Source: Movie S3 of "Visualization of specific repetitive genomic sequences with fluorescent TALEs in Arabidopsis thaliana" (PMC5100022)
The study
The authors make stable transgenic Arabidopsis plants expressing TALEs (engineered DNA-binding proteins) fused to fluorescent proteins, and use them to image repeated DNA sequences such as centromeres, telomeres and rDNA in nuclei of living plant organs.

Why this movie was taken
It is part of the live imaging of telomeres. It shows a root hair cell of a ku70 mutant, whose telomeres are longer than normal and so offer more binding sites. The cell expresses TALE_telo C-tdTomato, which binds telomere repeats; its fluorescence is shown in grey. Frames are maximum intensity projections of a z-stack (the methods give 10-20 planes, 0.6-1.0 µm apart). The same sequence plays twice: first without marks, then with coloured lines added by the authors, one colour per tracked signal. The printed clock runs from 00:00 to 00:58 in each round, read here as hours:minutes, which would be about 2 min per frame. No scale bar in the movie.

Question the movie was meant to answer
How do individual telomere signals behave over time within a nucleus of a living root hair cell?

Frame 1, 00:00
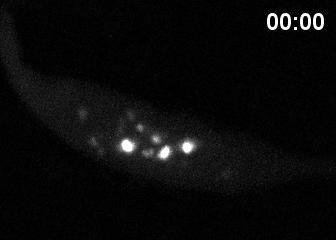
The nucleus of a root hair is being followed through its chromosome ends, the telomeres. Arabidopsis telomeres are TTTAGGG repeats that shield the ends from being treated as breaks. Ku70, as part of the Ku complex, normally limits their elongation by telomerase (PMC4231758), so in this ku70 mutant longer repeat arrays hold more TALE_telo C-tdTomato. In other work, Arabidopsis telomeres tend to gather around the nucleolus (PMC3436855), root hair nuclei become polyploid by endoreplication (PMC12362249), and their elongated shape and movement depend on nuclear envelope complexes linked to myosin XI-i (PMC13200780).

Now the nucleus is a long spindle drawn into thin tails at both ends, outlined by faint, probably unbound TALE in the nucleoplasm; such a shape fits pulling by the cytoskeleton, which is not labelled. Three foci dominate, with about nine or ten weaker ones, most of them grouped in the middle of the nucleus. A diploid set has 20 chromosome ends, so some foci probably combine several telomeres or sister copies, while others fall below detection. The bright foci could be clusters, unusually long arrays or internal telomere-like repeats; one is elongated, perhaps two neighbours unresolved. No nucleolus is distinguishable to test perinucleolar placement.

The time series will ask whether these telomeres move independently, or are carried together as the nucleus moves and deforms.

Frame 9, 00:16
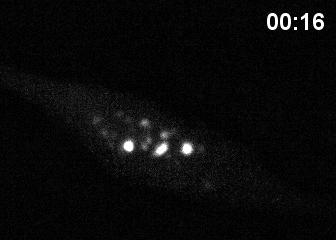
The nucleus is being carried along the hair and reshaped from outside while its central telomeres hold their arrangement. The frames have been recentred on the nucleus: the camera's noise pattern slides past it in the steps where it can be read, by up to about half the spacing of the outer bright foci per 2 min. If the stage was still, the nucleus is travelling roughly along its long axis, toward its hooked tail. Over 16 min that tail swings out until nearly straight and the opposite tail tilts the other way, while the middle of the body keeps nearly its width. Actin-myosin pull could do this, though actin is unlabelled and dimming nucleoplasmic TALE, probably partly bleaching, makes the edge less certain.

The three bright foci keep their order and nearly their spacing, so their chromatin probably deforms little or is tethered together. Outlying weak telomeres move more: the two toward the formerly hooked tail draw closer to each other and to the cluster, and the one toward the other tail shifts inward, mostly in the last 2 min. Chromatin there may simply follow the changing envelope. Local motion also occurs, as the faint pair between two bright foci turns from lying along the nucleus to across it. The elongated bright focus tilts and stays elongated, which supports two linked signals without resolving them.

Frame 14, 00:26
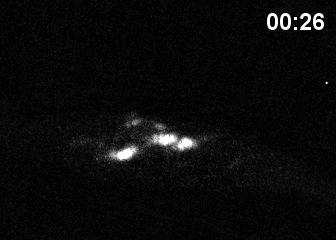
The nucleus recoils and then is drawn out again, and its central chromatin shifts in both phases. By 00:20 the long tails have retracted into a short spindle; from 00:22 it lengthens, one end bends over, and by 00:26 its tails again run out of view while the body has grown fainter. A pull relaxing and returning, probably through actin-myosin, fits this reversal within minutes. The second pull also turns the nucleus: from 00:22 to 00:26 its outline and the line through the outer bright foci both tilt by roughly 10°.

The three bright telomere foci ride through the recoil with nearly constant spacing, but the middle one crosses to the other side of the line between its neighbours at 00:18–00:20, as roll or local deformation would cause. Then, over the last 4 min, it moves roughly a quarter farther from one neighbour and closer to the other, so any tether among them is compliant. Either local strain or independent chromatin movement could do this. All three streak in nearly the same direction at 00:26, which suggests the nucleus moved while the z-planes were being collected; the lost weak foci may be smeared or hidden rather than gone.

The middle focus stays elongated at 00:20 while a neighbour is round, so its shape is not just motion blur.

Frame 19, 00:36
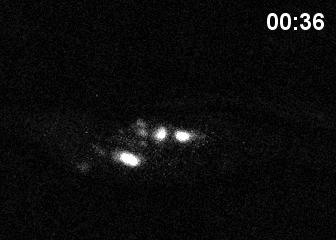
The telomere-bearing chromatin mostly moves as one compliant body, then tilts late in this interval. Until 00:34 the three bright telomere foci keep their order with only modest changes in spacing, so the arrangement reached in the second pull does not spring back at once. The camera background hardly slips at 00:32–00:34, so the nucleus was then nearly stationary. In the last 2 min the line through the outer foci tilts by about 10° and shortens by about 10%, while the bright pair's own spacing holds. The faint outline of the nucleus keeps nearly the same axis, within about 5°, so rolling about the long axis or internal flexing explains the tilt better than an in-plane turn of the whole nucleus. The outer foci streak at 00:36, which makes the shortening less certain.

A faint strand also arches beside one end of the nucleus from 00:30; it could be a thin nuclear tail or a neighbouring strand.

Weak telomeres reappear by 00:30, supporting blur rather than loss at 00:26. If the two nearest the bright foci are the same throughout, they approach, part and approach again, showing local mobility beyond shared nuclear movement.

The middle focus shows a dimmer companion at 00:32–00:34, strengthening the case for neighbouring signals; by 00:36 the companion is no longer clearly identifiable.

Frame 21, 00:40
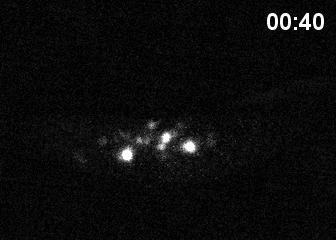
The bright telomeres swing back as a loosely coupled unit inside a nucleus that barely turns, undoing the late tilt at 00:36. Over 4 min the line joining the two outer bright foci swings by about 16°, while the three keep their order and end about 3–17% farther apart. The faint outline of the nucleus stays within about 5° of the same axis, so roll about the long axis, or chromatin flexing within the envelope, explains this better than an in-plane turn of the whole nucleus. The shared direction also argues against three telomeres moving independently. Cytoskeletal pull could drive such a roll, but actin is not labelled.

At 00:38 the middle focus smears toward the single focus and its neighbour streaks too, so the middle focus's brief approach to that neighbour may reflect movement during the z-stack.

By 00:40 the outer foci are round, implying a steadier nucleus, and the middle focus resolves into a bright signal with a dimmer companion. Blur cannot easily explain that, so two nearby telomere-repeat loci, or separated sister copies, are now the best reading. Several weak telomeres also sharpen again, though the blur prevents secure matching with those at 00:36.

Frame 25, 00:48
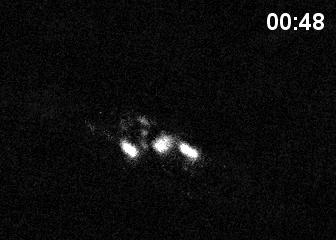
The nucleus turns, most strongly between 00:42 and 00:44, and its telomeres follow unequally. In that step its faint outline tilts by roughly 13°, and the outermost weak telomeres at the two ends swing in opposite directions across the long axis, by about 15–20° if they are the same signals. The line through the outer bright foci turns only about 4° then, and some 9° over the whole interval. Stronger cytoskeletal pull on the ends than on the centre would explain this. The camera background also slips sideways by about one outer-foci spacing in the same 2 min, so the nucleus was displaced across its axis or the stage was moved.

In that same step the middle bright focus drops toward the line between its neighbours as the weak telomeres beside it shift farther away, as expected if a roll moves signals at different depths oppositely. Roll alone cannot explain the later change along the axis: the middle focus ends about 20% closer to the single focus, while the outer pair's separation falls only about 5%. This points to some internal deformation.

By 00:46 three weak telomeres line up across the nucleus, and they hold there at 00:48. Parallel streaking of the outer foci then fits the nucleus setting off along its length, away from the formerly hooked tail, which the background shift also suggests. This motion, with the roll, could hide the middle focus's companion.

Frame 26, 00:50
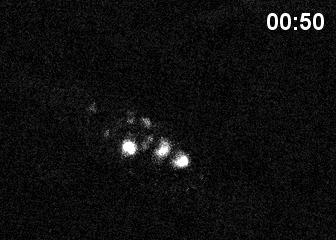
The nucleus shoots along its length and turns again, with its far ends following this time. The camera background slips by about one outer-foci spacing in these 2 min; if the stage was still, the nucleus has travelled that far, roughly along its long axis and away from the tail that was hooked at the start. The line through the outer bright telomeres rotates about 13°, the middle focus turns with them, and the outermost weak telomere swings the same way if correctly matched. Whole-nucleus movement, probably from cytoskeletal pull, explains this shared direction.

The chromatin still does not move as a rigid body. The middle focus keeps its distance from the outer bright focus beside the weak central telomeres, but ends about 20% closer to the other one, while the outermost weak telomere moves farther out. Local compression or tilt in depth could do this, and streaking at 00:48 makes the size uncertain. The aligned weak telomeres also break formation, the central one shifting from one neighbour toward the other, which suggests local mobility.

With the outer foci round again, the nucleus was steadier during this z-stack. The middle focus remains elongated, consistent with a companion persisting unresolved through 00:48.

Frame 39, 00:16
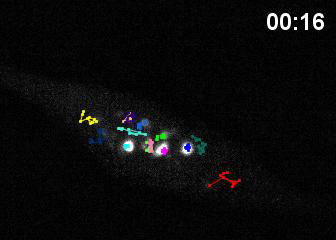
By the end of the hour the nucleus still holds its three bright telomere foci in order, and their spacing changes little over the last 8 min. Its travel continues, though: the camera background slips by about half the outer-foci spacing in each of the first two steps, so a steady arrangement here does not mean a resting nucleus. The middle focus broadens toward neighbouring weak telomeres at 00:54, then is compact and elongated at 00:58. Motion during the z-stack or a companion moving out of line could explain this; the weak telomeres are too faint by then to follow securely.

The record then restarts from 00:00 with the authors' tracks, so this is the same nucleus, not recovery. By 00:16 each bright focus has wandered less than its own width in the recentred frames, while the outermost telomeres and one weak central telomere have travelled several times farther. The one toward the far tail makes its largest step, inward, as the tails straighten, which supports chromatin following the deforming envelope. The central excursion lies along the nucleus beside nearly still neighbours, suggesting local mobility, though a faint spot could be mislinked. About ten weak signals are tracked.

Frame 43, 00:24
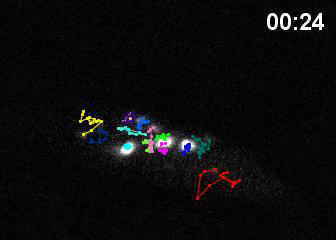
The two ends of the nucleus recoil and then separate again, and the authors' tracks show that the outermost telomeres go with them. The distance between these two telomeres shrinks by about 12% to 00:20 as the tails retract, then grows by about 20% by 00:24 as each moves outward in opposite directions. That opposed motion fits stretching, probably by actin-myosin, better than drift or independent diffusion. The big sideways jump of one of them at 00:18–00:20 is less secure, because the spot is faint and could be mislinked.

The outer bright foci end almost as far apart as they began, so the pull is largely taken up by peripheral chromatin. The middle focus, however, crosses the line between them at 00:18–00:20, and a weak telomere beside it shifts the same way. Central deformation, or roll, therefore begins during the recoil, before the second pull. Streaked foci at 00:18 make the exact timing uncertain.

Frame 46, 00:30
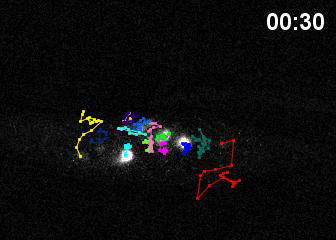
The nucleus is turned while it is still being pulled, and its ends swing further than its centre. The line joining the two outermost tracked telomeres rotates by about 20°, the faint outline of the nucleus by about 14°, and the line through the outer bright foci by only about 10°, all in the same direction. Force on the tails, probably from actin-myosin, would explain this lag. These end telomeres also separate by about 15% up to 00:28 and then draw back by about 10%, whereas the outer bright foci stay almost equally spaced.

The middle focus moves away from the line between its neighbours, ending about 15% farther from one and somewhat closer to the other, so roll or local shear accompanies the turn. One end telomere jumps sideways at 00:26–00:28; the bent tail swinging back could carry it, though a mislinked faint spot remains possible. Streaking at 00:26–00:28 largely clears by 00:30, as expected if the nucleus has steadied.

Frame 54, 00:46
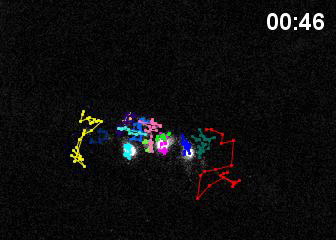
The bright telomeres tilt one way and then further back, and only late in that return does the nucleus itself clearly turn. The line through the outer bright foci rotates about 10° by 00:36, then about 25° back by 00:46, fastest at 00:36–00:40, while their separation stays within roughly 10%. Streaked foci at 00:36–00:38 fit movement during the z-stack near the reversal. The faint nuclear outline holds its axis within about 5° until 00:42, so the first tilt and most of the return are better explained by roll or by chromatin flexing inside the envelope.

Both tracked end telomeres tilt in the sense of the first swing. On the return, one lingers until 00:42, then swings across the nucleus by 00:44, in the same step as the outline turns by roughly 13°. This end telomere thus follows the nuclear body more closely than the bright foci do; a mislinked faint spot remains possible. The other end's track stops at about 00:36, probably from lost detection, so it cannot test this.

The middle focus returns toward the line between its neighbours by 00:44, consistent with accompanying roll or local deformation.

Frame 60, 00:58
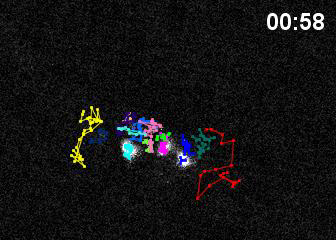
The nucleus makes one last turn and keeps its arrangement while it goes on travelling. Almost all the change among the telomeres falls between 00:48 and 00:50, when the line through the outer bright telomere foci rotates about 13° and shortens by roughly 7%. In these recentred frames the outer bright focus farther from the weak central telomeres moves most, the middle one less than half as far, and the other least. The end telomere still being tracked, at the opposite end of the nucleus, swings in the same rotational sense, which supports a turn of the whole nucleus with some local compression or tilt. The camera background slips by a full outer-foci spacing in that step and by about half of one in each of the next two, so the nucleus is probably running along the hair, not coming to rest. Streaking at 00:48 fits the start of this run. Relative to each other the bright foci then only jitter.

Most weak-telomere tracks gain little or no visible length here, probably because dimming ended detection.

Over the hour, the bright foci stay within small territories, whereas the end telomeres range several times farther. The recentring helps to make it so: it removes shared travel and holds the bright foci near the middle, while turning moves the ends most. The paths therefore show rearrangement within a pulled, flexible nucleus without measuring telomere mobility itself.

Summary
Telomeres in this ku70 root hair nucleus, marked by TALE_telo C-tdTomato, are carried by a nucleus that is stretched, released, turned and moved along, probably by actin-myosin, which is not labelled. At 00:00 the nucleus is a spindle with long tails, holding three bright foci and about ten weaker signals. Its hooked tail straightens by 00:16, it recoils by 00:20, then is drawn out and turned by 00:26–00:30. The line through the outer bright foci reaches its extreme tilt at 00:36 and swings back about 25° by 00:46, yet the nuclear outline holds its axis within about 5° until 00:42 and turns only at 00:42–00:44. Another turn of about 13° follows by 00:50.

The frames are recentred on the nucleus. The slipping camera background suggests that it first travels toward the hooked tail and, from 00:46, the other way, by up to one outer-foci spacing in 2 min; a moving stage is not excluded.

The three bright foci keep their order, and the outer pair ends about 8% closer than it began. The middle focus shifts between them, so the chromatin is compliant. Nucleoplasmic TALE dims, probably partly by bleaching, while background noise rises as though the display were brightened, so absolute intensities cannot be compared.

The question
The movie answers partly. Individual telomere signals persist and rearrange modestly; no bright focus visibly fuses with or splits from another. The tracks at 00:24 and 00:58 show compact paths for the bright foci and paths roughly two to four times wider for the end telomeres. Much of that contrast follows from recentring, which removes shared travel and holds the bright foci near the middle, and from turning, which moves the ends most, as at 00:44 and 00:50. Opposed end movements at 00:20–00:24 show stretching too. Changes in the middle focus's spacing suggest local movement, but roll could contribute. In other work, tobacco leaf telomeres moved up to 2 µm in 30 min (PMC5599988), with nuclear translation and rotation corrected in 3D. Without a scale, depth or such correction, intrinsic mobility remains unmeasured here, and weak tracks may be mislinked or end early.

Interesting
First, the middle bright focus has a dimmer companion at 00:32–00:34 and 00:40. It could be two nearby telomere-repeat loci or separated sister copies. I am moderately confident of two signals, but not of their identity. Faster, higher-resolution stacks and sequential chromosome-specific FISH would test this.

Second, three foci far outshine the rest. They could be telomere clusters, especially long arrays or internal telomere-like repeats. A few dominant signals also appear in the elongation-zone nucleus of the paper's other telomere movie, so they are not peculiar to this stretched nucleus. The inequality is clear; its cause is unknown. Co-imaging a centromere marker, subtelomere-specific FISH and comparison with wild-type nuclei of matched ploidy would separate these.

Third, at 00:34–00:40 the bright foci tilt and swing back inside an outline that barely turns, whereas at 00:42–00:44 the outline and the ends turn more than the bright foci. Roll about the long axis or chromatin slipping within the envelope could explain the first, and pull concentrated on the tails the second. The mismatch is moderately secure, because the outline is faint and foci streak at 00:36–00:38; the mechanics are a guess. In root hairs, SUN-WIP-WIT complexes and myosin XI-i support nuclear shape and movement (PMC13200780), so envelope, nucleolar and actin markers in 3D, with latrunculin B or myosin XI-i mutants, would test it.

